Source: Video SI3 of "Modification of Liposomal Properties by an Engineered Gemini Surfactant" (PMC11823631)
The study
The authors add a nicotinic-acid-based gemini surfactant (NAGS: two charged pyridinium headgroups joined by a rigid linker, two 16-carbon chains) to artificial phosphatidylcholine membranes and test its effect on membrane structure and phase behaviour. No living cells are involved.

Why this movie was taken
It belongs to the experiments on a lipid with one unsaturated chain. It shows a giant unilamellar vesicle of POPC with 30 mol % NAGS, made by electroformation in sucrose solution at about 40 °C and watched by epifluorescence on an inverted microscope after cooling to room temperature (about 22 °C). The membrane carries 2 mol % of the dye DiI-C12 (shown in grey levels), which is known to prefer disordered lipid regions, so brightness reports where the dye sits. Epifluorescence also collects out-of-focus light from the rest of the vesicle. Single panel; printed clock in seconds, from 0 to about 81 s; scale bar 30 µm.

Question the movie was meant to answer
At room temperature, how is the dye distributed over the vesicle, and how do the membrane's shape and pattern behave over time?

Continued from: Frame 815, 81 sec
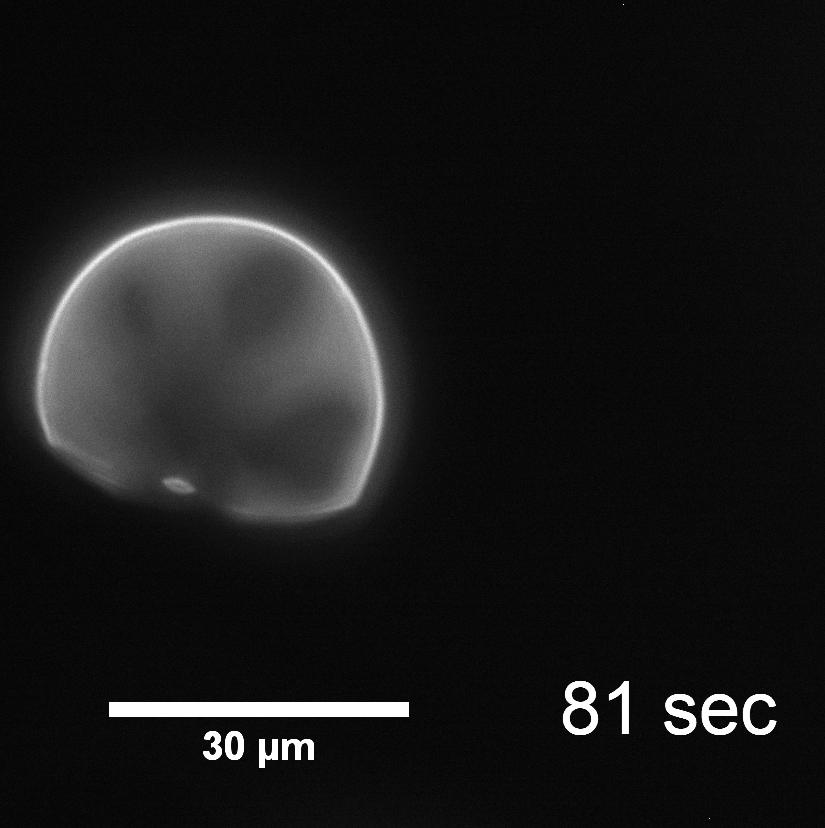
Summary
A POPC bilayer containing NAGS has separated into coexisting regions. DiI-C12 collects in presumably disordered, POPC-rich membrane and is depleted from membrane that is probably NAGS-rich and tightly packed. Separation is already present at 0 s, so the movie shows neither its onset nor its dependence on cooling. Over 81 s the vesicle keeps one domain map, seen at different depths as focus moves and from a slowly changing angle as the vesicle rolls. Near 14, 41, 46 and 56–58 s, the cap shows a lobed, continuous dye-poor area divided by dye-rich arms. Between 14 and 58 s this pattern shifts about 6 µm toward the dented side relative to the far rim, so the vesicle has probably turned by very roughly 10–20°; thermal rotation alone should give only a few degrees, so weak flow is likelier. Near 26, 44 and 61 s, the opposite side looks almost evenly dyed, and at 61 s dye-poor notches appear along the dented side, probably turned there by the roll. The arms do not merge or retract, and the dent and corners persist. This suggests a solid-like phase that braces fluid membrane. The vesicle also drifts, is moved about 22 µm near 53 s, probably by the stage, and turns in the plane of view by about 4° after 65 s. The brightness drop at the start affects vesicle and background alike, so it is an exposure or display change; the slower fading that follows is probably bleaching.

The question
The movie answers this partly. It clearly shows uneven dye: broad dye-rich membrane beside a lobed dye-poor area concentrated toward one cap and down the dented side (14, 46 and 58 s). On the cap the dye-poor area is about half as bright as the dye-rich membrane; out-of-focus light adds to both, so the true contrast is probably stronger. At 61 s the opposite side is nearly even apart from the dented side, though out-of-focus light could hide small domains. The domain pattern lasts at least 67 s without visible coarsening, and the dent persists throughout. The far arc looks angular at 19 s but rounder at 61 and 81 s; the roll and changing depth together probably explain this, although some relaxation is not excluded. Gel-like order and NAGS enrichment remain inferences, and one vesicle cannot show how common this is.

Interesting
1. Dye-rich arms, one narrowing to about 1 µm, persist between rounded dye-poor lobes. Similar flower-shaped solid domains grow as single crystals when DPPC/DOPC vesicles cool, with flat cores and petals that bend without stretching (PMC11043355), and solid domains there keep fixed shapes without coalescing (PMC11358708). The dye-poor phase here may have grown in the same way. I am fairly confident that it is solid-like, but less so about its growth. Photobleaching recovery with a dye that enters both phases would test mobility; filming reheating and cooling at different rates would test growth.

2. The dented side has corners and straight edges that change with depth and with the roll, and some edges carry dye. Solid domains resist being curved in two directions at once, so stiff membrane may fold or flatten adjoining fluid membrane. Confidence is moderate, because dye exclusion and flatness do not match everywhere. Confocal stacks with mild osmotic swelling or micropipette tension would show whether the kinks persist.

3. Two dye-rich patches lie in the dye-poor wall of the dent, about 4 µm apart when both are visible at 16 s. The one nearer the cap, an islet about 3 µm long, shows a dimmer centre late in the movie (65–81 s). It could be a trapped fluid patch bulging under line tension. Confidence is low, since defocus can mimic an outline. Confocal sectioning, then gentle osmotic deflation, would show whether either patch protrudes or buds.

